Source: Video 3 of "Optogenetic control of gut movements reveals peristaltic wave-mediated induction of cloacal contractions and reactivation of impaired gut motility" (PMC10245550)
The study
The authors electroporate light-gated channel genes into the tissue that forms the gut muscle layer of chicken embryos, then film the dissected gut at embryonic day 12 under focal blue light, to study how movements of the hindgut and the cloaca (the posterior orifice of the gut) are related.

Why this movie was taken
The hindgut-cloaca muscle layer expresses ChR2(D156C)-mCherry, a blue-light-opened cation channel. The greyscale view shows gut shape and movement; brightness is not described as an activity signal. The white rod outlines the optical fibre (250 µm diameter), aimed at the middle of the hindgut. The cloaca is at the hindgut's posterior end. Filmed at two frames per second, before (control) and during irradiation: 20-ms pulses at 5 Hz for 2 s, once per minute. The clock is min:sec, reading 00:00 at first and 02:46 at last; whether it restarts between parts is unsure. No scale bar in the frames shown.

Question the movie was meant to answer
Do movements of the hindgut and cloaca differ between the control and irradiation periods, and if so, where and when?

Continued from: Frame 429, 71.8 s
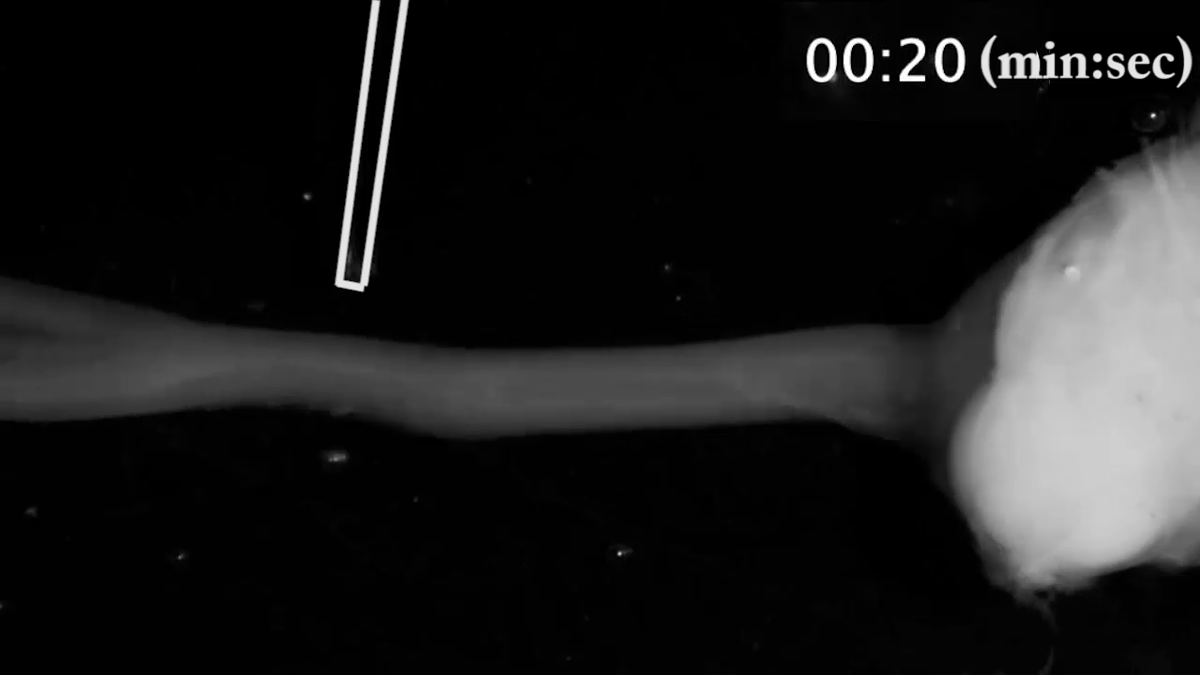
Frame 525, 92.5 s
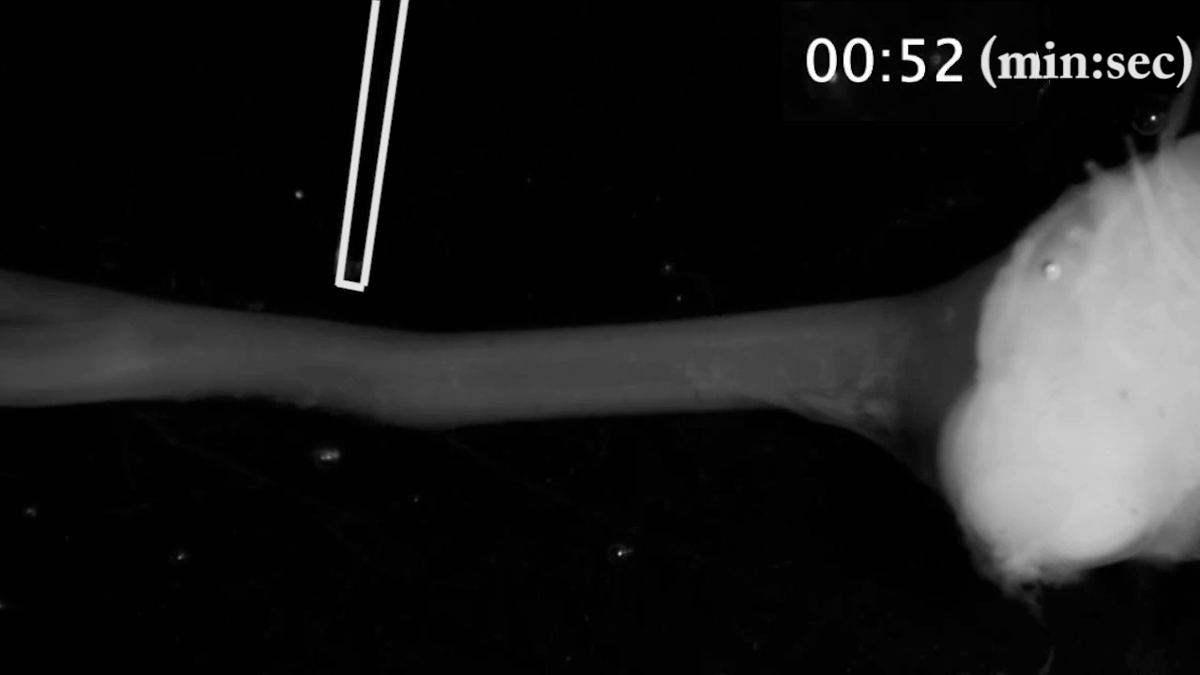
The cloacal end closes further, then the hindgut and cloaca relax. From 00:21 to 00:23 the cone collapses to a narrow neck, about a third narrower than at rest, and the wall beside the fibre completes a slide of roughly 0.5 to 0.7 mm toward the cloaca, with the fibre outline as scale. The neck stays drawn in until about 00:25. By 00:27 it is half reopened, the gut is sliding back upstream and the dark band is fading; by 00:31 the flare is smooth and the posterior tissue eases back toward the gut, as an elastic recoil would.

Circular muscle in mid-hindgut is already near its resting width while the neck is closed, whereas the distal tube and the cone recover last and are still slightly narrow at 00:41. Relaxation therefore follows roughly the order of contraction, as calcium is cleared and crossbridges let go. A closure that outlasts the contraction in mid-hindgut is easier to explain by cloacal muscle shortening than by a push from that stretch of gut.

No new constriction starts through 00:52, so one pulse train yielded a single wave followed by quiet, much like the control. If the first light came near 00:10, the next is due around 01:10.

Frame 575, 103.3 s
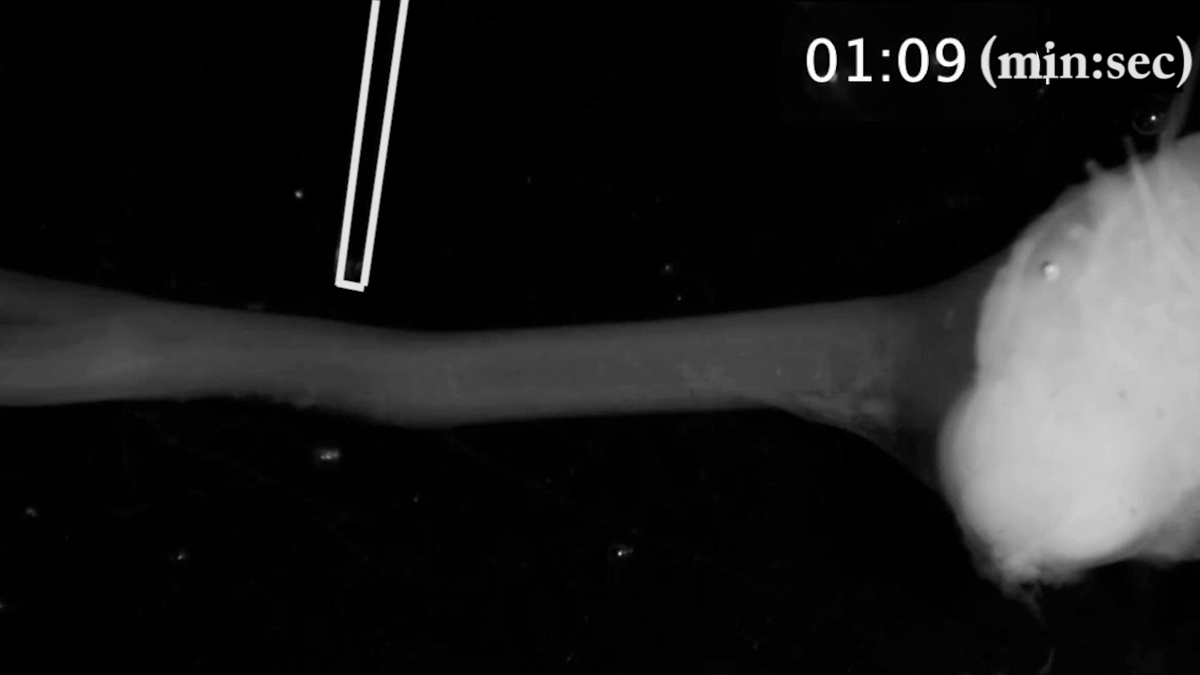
The hindgut and cloaca stay at rest from 00:52 to 01:09. The wall starts no constriction beside the fibre or upstream, and the cloacal junction keeps its smooth flare without a notch or renewed band. Almost 50 s have now passed since the light-evoked wave reached the junction, a rest at least comparable with the quiet filmed after the spontaneous wave.

This stillness says something about the channel. In other cells, ChR2(D156C) can keep conducting for tens of seconds after a flash, so some depolarising current may outlast the pulses here. Yet the muscle neither holds a contraction nor fires repeatedly. Probably the residual current is too small, or calcium-channel inactivation and refractoriness in the pacemaking network end each response.

With no wave approaching from upstream just before light is due near 01:10, narrowing that begins at the fibre would be hard to credit to chance a second time.

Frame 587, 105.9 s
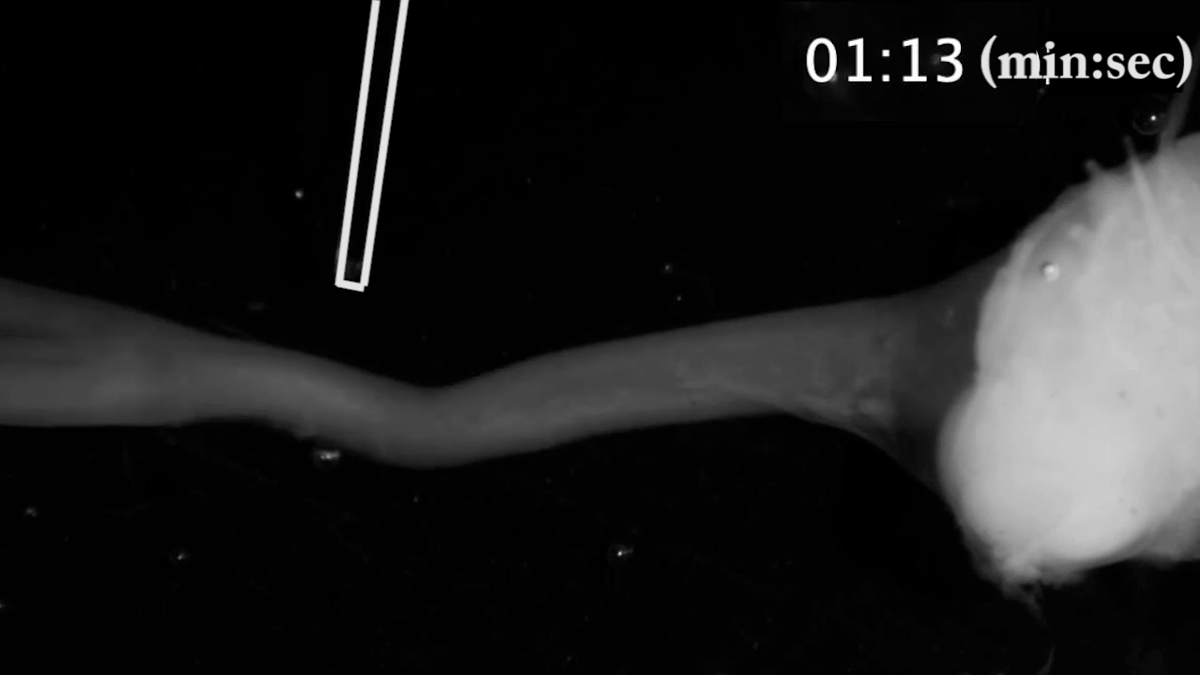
The lit hindgut contracts a second time, which makes chance an unlikely explanation. Light falls on the fibre-facing wall at 01:10, one minute after the first train, with the muscle at rest. The wall barely changes until about 01:11, narrows and starts to bend at 01:12 before the train ends, and by 01:13 has thinned by roughly a sixth just beyond the fibre. The lag of about two seconds is close to the first trial's and fits ChR2(D156C) depolarising the muscle to threshold, then calcium entry and crossbridge shortening. A direct effect of light or heat is unlikely: in the companion gut expressing mCherry alone, light trains start no contraction at the fibre, and its waves keep arriving from upstream.

The muscle has therefore recovered its excitability within a minute. The far upstream wall is again slightly fuller rather than narrowed, perhaps from displaced contents, so no wave arrived from there.

The bend recurs where the tube was already slightly bent at rest, fitting buckling or one-sided longitudinal shortening. The cloacal flare stays still, so the early response is again local.

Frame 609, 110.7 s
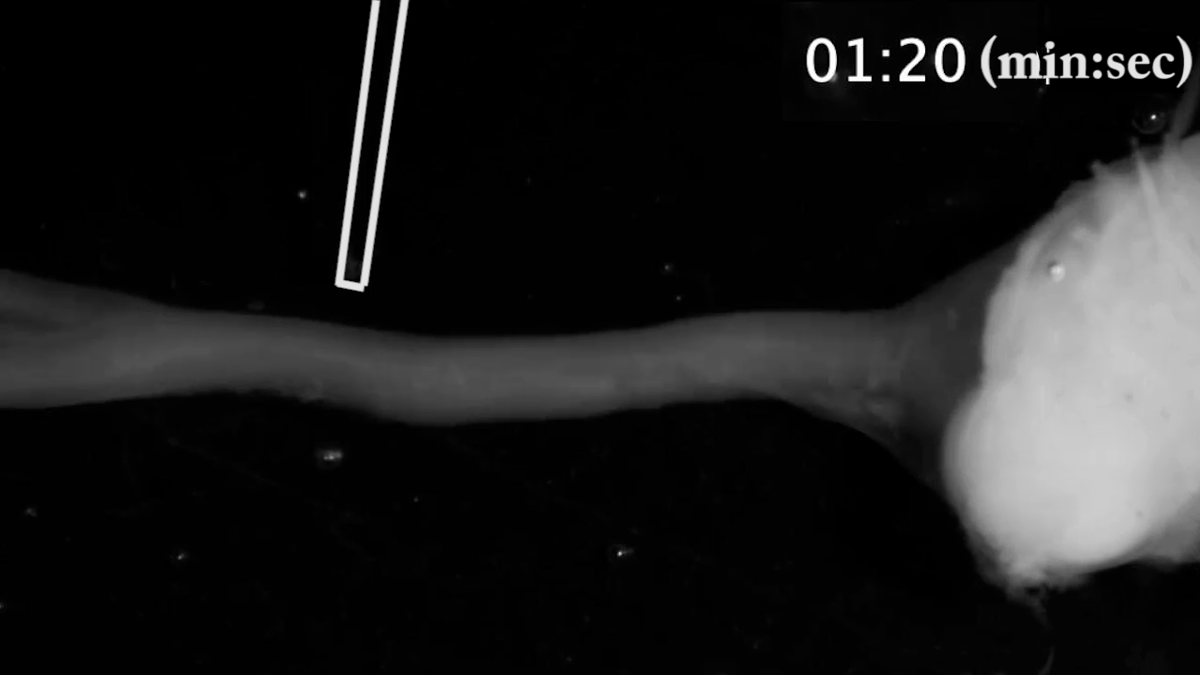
The second evoked contraction spreads both ways from the lit muscle, repeating the first trial with similar timing. Between 01:13 and about 01:18 the upstream narrowing moves away from the fibre. The other front, marked by the kink in the fibre-facing wall, advances steadily toward the cloaca and reaches the junction by 01:19 to 01:20, about 9 to 10 s after light onset. If the fibre outline is to scale, this front travels at very roughly half a millimetre per second. That pace, continuing after the pulses end, fits active regeneration from cell to cell rather than light acting along the whole tube.

Wall near the original bend straightens and widens slightly while the front is still moving, so circular muscle that shortened first may already be relaxing.

The cloacal flare holds its form until the front arrives, when a sharper angle appears on its fibre-facing flank and the posterior tissue is pushed back slightly. The cloacal response again follows the wave, not the light, but its active contribution remains unresolved.

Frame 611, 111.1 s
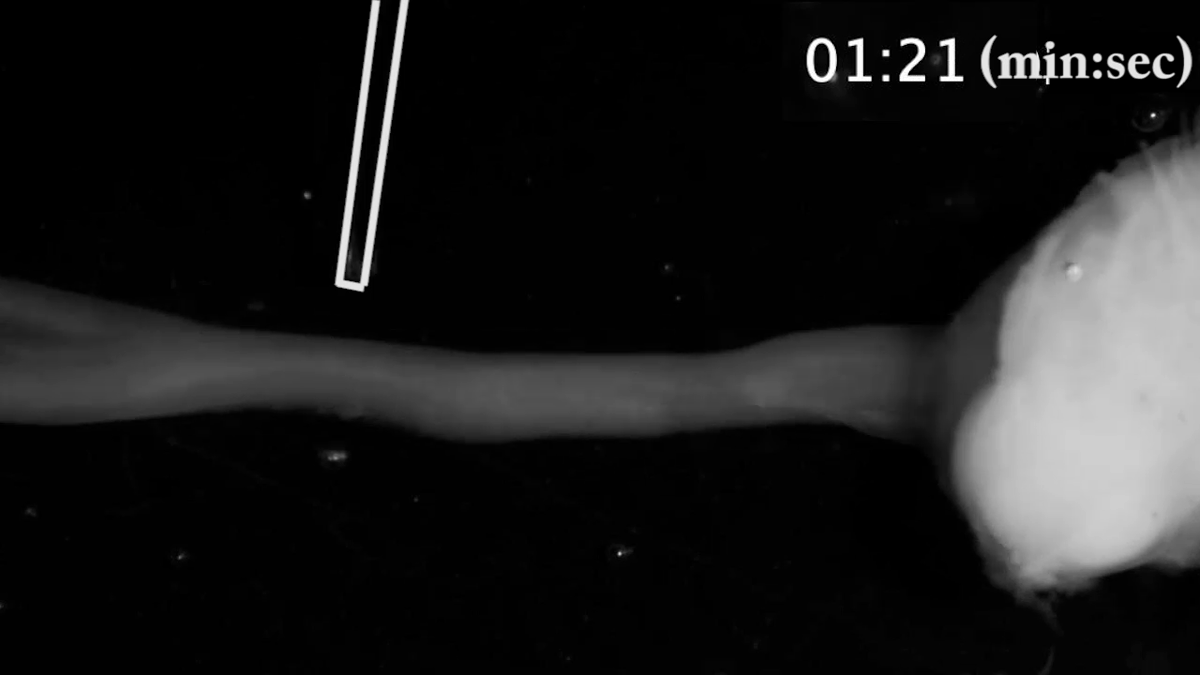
The second evoked wave now sets off the abrupt phase at the cloacal junction, about 11 s after light onset, as in the first trial. Within about a second, both flanks of the flare draw in, the cloacal cone shortens, and a darker transverse band replaces the smooth funnel. The repeat shows that the event follows the wave reproducibly.

The upstream wall slides toward the cloaca by nearly as much as the junction, roughly 0.3 to 0.4 mm if the fibre outline is to scale, so lengthening of the visible hindgut cannot account for most of it. The far upstream wall moves least and the distal wall most, which is what a pull from the cloacal end would give; a push from muscle beyond the field should move the upstream wall at least as far. In other day 12 guts such jerks coincide with cloacal contraction and vanish when the cloaca is cut away (PMC8874353), so active shortening there is the likeliest cause here too. The posterior tissue moves the same way but less far, which fits a pull from muscle tethered behind it. Narrowing of both flanks agrees with circular contraction, though infolding could look similar.

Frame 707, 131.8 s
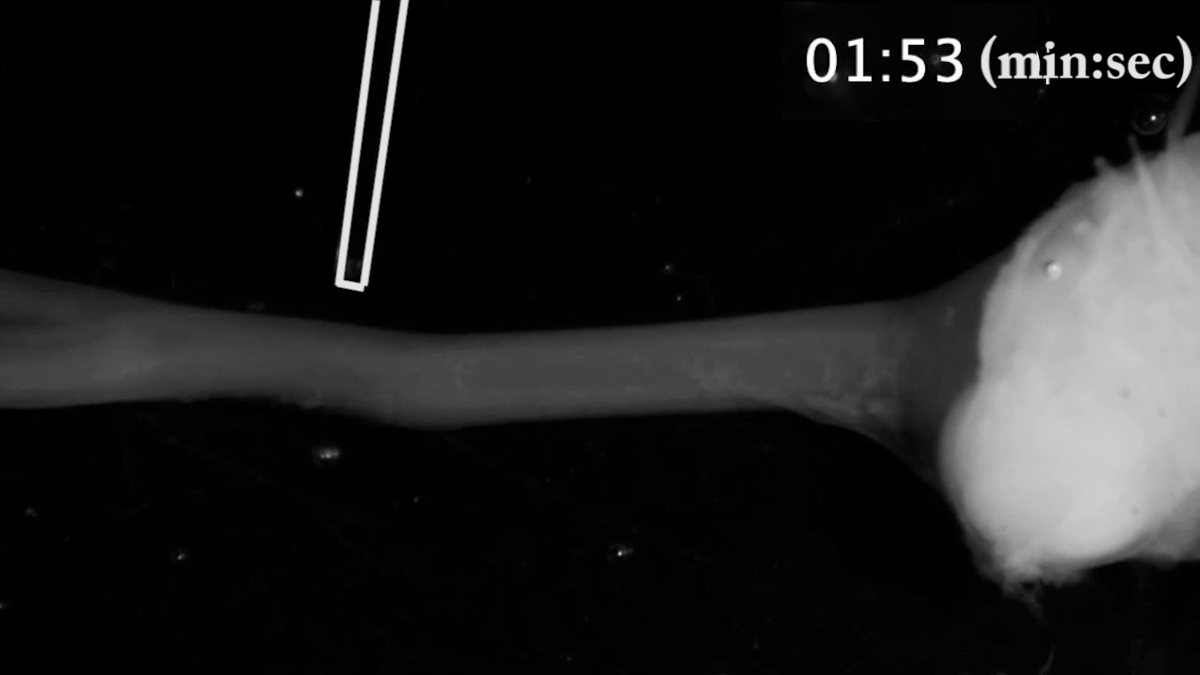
The hindgut-cloaca junction draws in further until about 01:24 and stays closed to about 01:27, then reopens as the muscle relaxes. At its narrowest the neck is more than 40% narrower than at rest, and the wall beside the fibre has slid roughly 0.5 to 0.7 mm toward the cloaca, with the fibre outline as scale. At 01:26 the fibre-facing kink has smoothed out, yet the neck is still narrow, with a dark band and a short cone, so the narrowing is more than the kink carried by the wave front. The far upstream wall has moved only about two thirds as far, which again fits a pull by contracting cloacal muscle rather than a push from upstream.

By 01:32 the flare is wide and the band faint. The hindgut has slid back upstream, its distal wall fills out slowly, and the posterior tissue keeps easing toward the gut. The quick reopening probably reflects loss of muscle force, and the slow drift elastic recoil.

No constriction follows through 01:53. The second pulse train again yields one wave and then quiet, consistent with a network that fires once and resets. Light is next due near 02:10.

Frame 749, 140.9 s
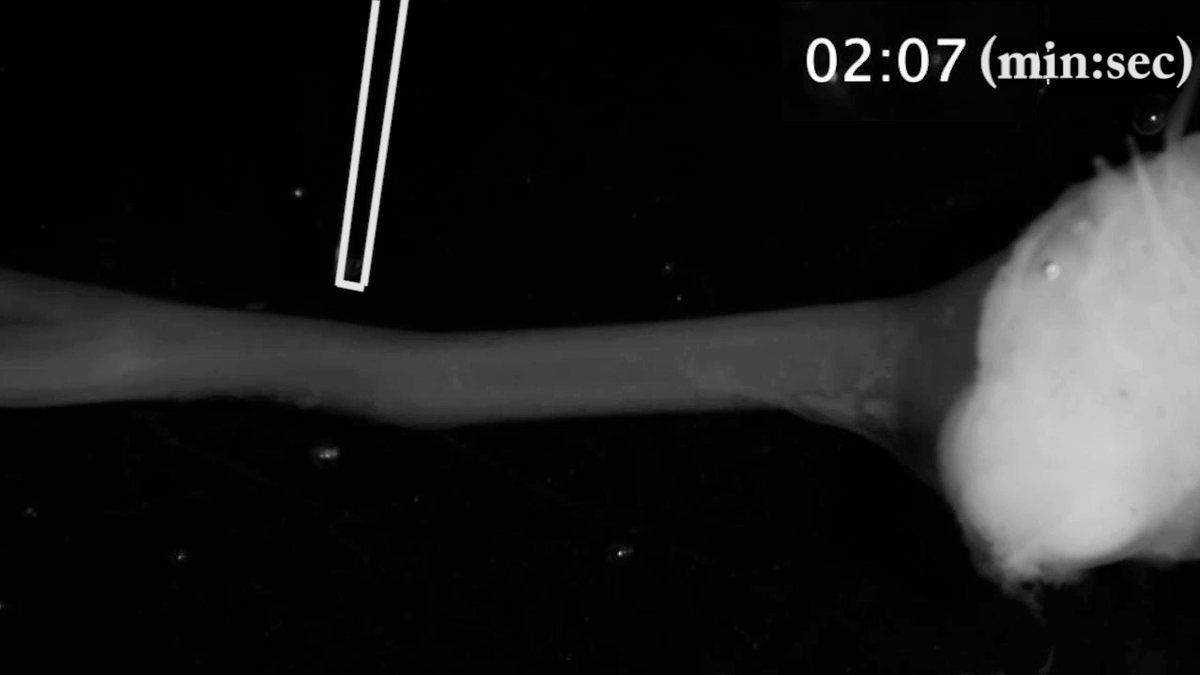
The hindgut and cloaca remain at rest from 01:53 to 02:07. Circular muscle starts no constriction beside the fibre, the wall upstream shows no clear narrowing, and the cloacal junction keeps its wide flare without a notch or dark band. The internal shading far upstream shifts slightly, but the wall's width does not follow, so this could be contents or mucosal folds settling rather than a contraction.

About 47 s have passed since the second evoked wave reached the junction. No spontaneous wave has appeared between light trains. Either the natural interval is longer than a minute, or each evoked wave resets the pacemaking network and delays the next spontaneous discharge; one control wave is too few to tell these apart.

The cloaca has not moved on its own in either gap between trains, which strengthens its link to arriving hindgut waves. The muscle enters the third train, due near 02:10, from rest.

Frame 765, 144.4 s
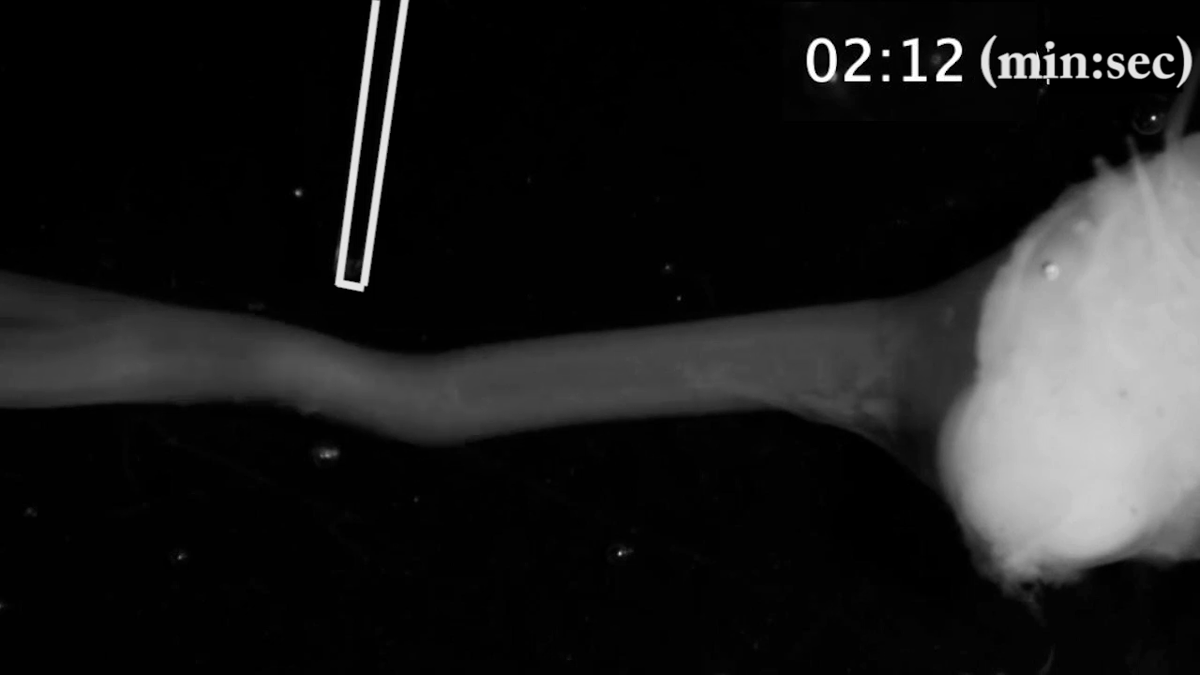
The lit hindgut contracts for a third time, so three light trains have now produced three local responses. Light falls on the fibre-facing wall at 02:10 and the muscle still holds its resting shape at 02:11. Late in 02:12 the wall at and just beyond the lit patch has narrowed by about an eighth, while the far upstream wall keeps its width. The response again fits ChR2(D156C) bringing muscle to threshold before calcium drives circular shortening, but it starts later each time: about 1.3, 2.0 and 2.7 s after light onset, with frames 0.7 s apart. Perhaps the channel passes less current after earlier light, or the muscle is not quite as excitable; either way it still fires.

The bend returns with its sharpest point about half a millimetre toward the cloaca from the lit patch, if the fibre outline is to scale. That offset favours buckling at the resting curve or the advancing front, although scattered light or one-sided shortening could contribute.

The distal hindgut swings with the bend without clearly thinning, and the cloacal flare stays still: the light alone has not moved the cloaca.

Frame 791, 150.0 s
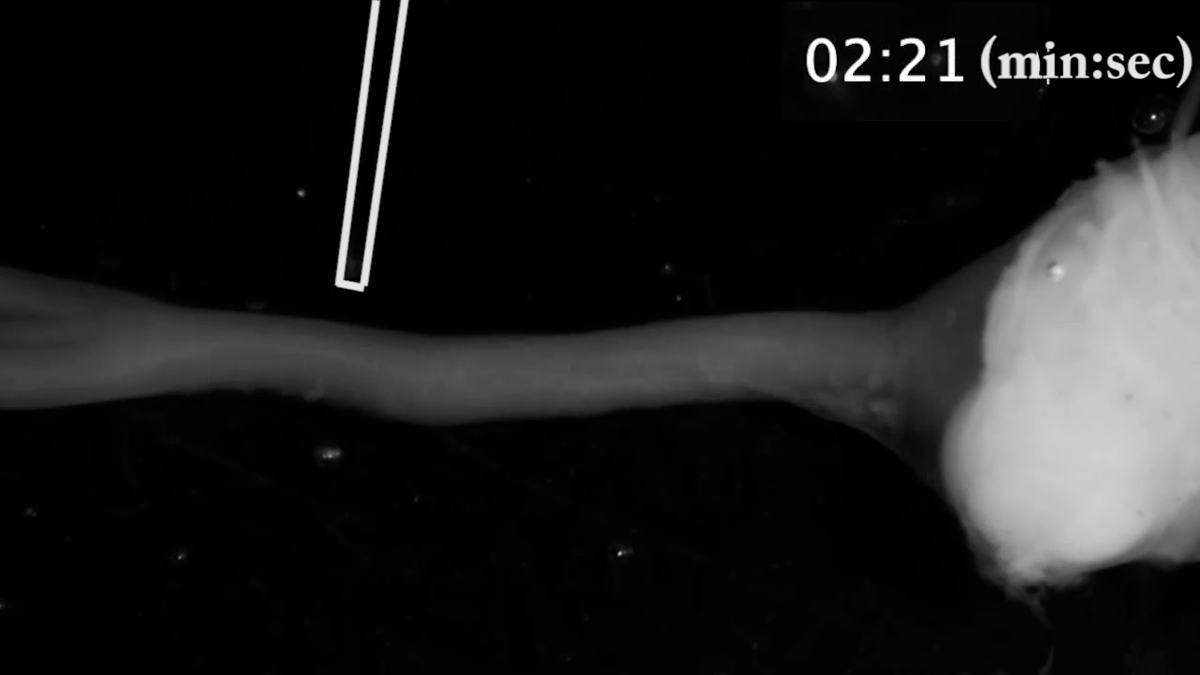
The third evoked contraction also spreads both ways from the lit muscle, so all three light trains have now started a two-way wave. By 02:15 the upstream wall has narrowed well beyond the fibre, ending in a step against wider gut. That step later softens to a taper while the far upstream wall stays wide, so this front may be slowing or the muscle there already relaxing.

Toward the cloaca, the kink deepens at 02:14, then advances steadily to reach the junction by about 02:21, roughly 11 s after light onset. Its pace is again near half a millimetre per second if the fibre outline is to scale, long after the pulses end, which fits regenerated excitation. Because the kink moves with the front, it is more than buckling at the resting curve.

The cloacal flare holds until the front arrives; then its fibre-facing corner sharpens and the posterior tissue shifts slightly away. No cone shortening or clear dark band has appeared yet.

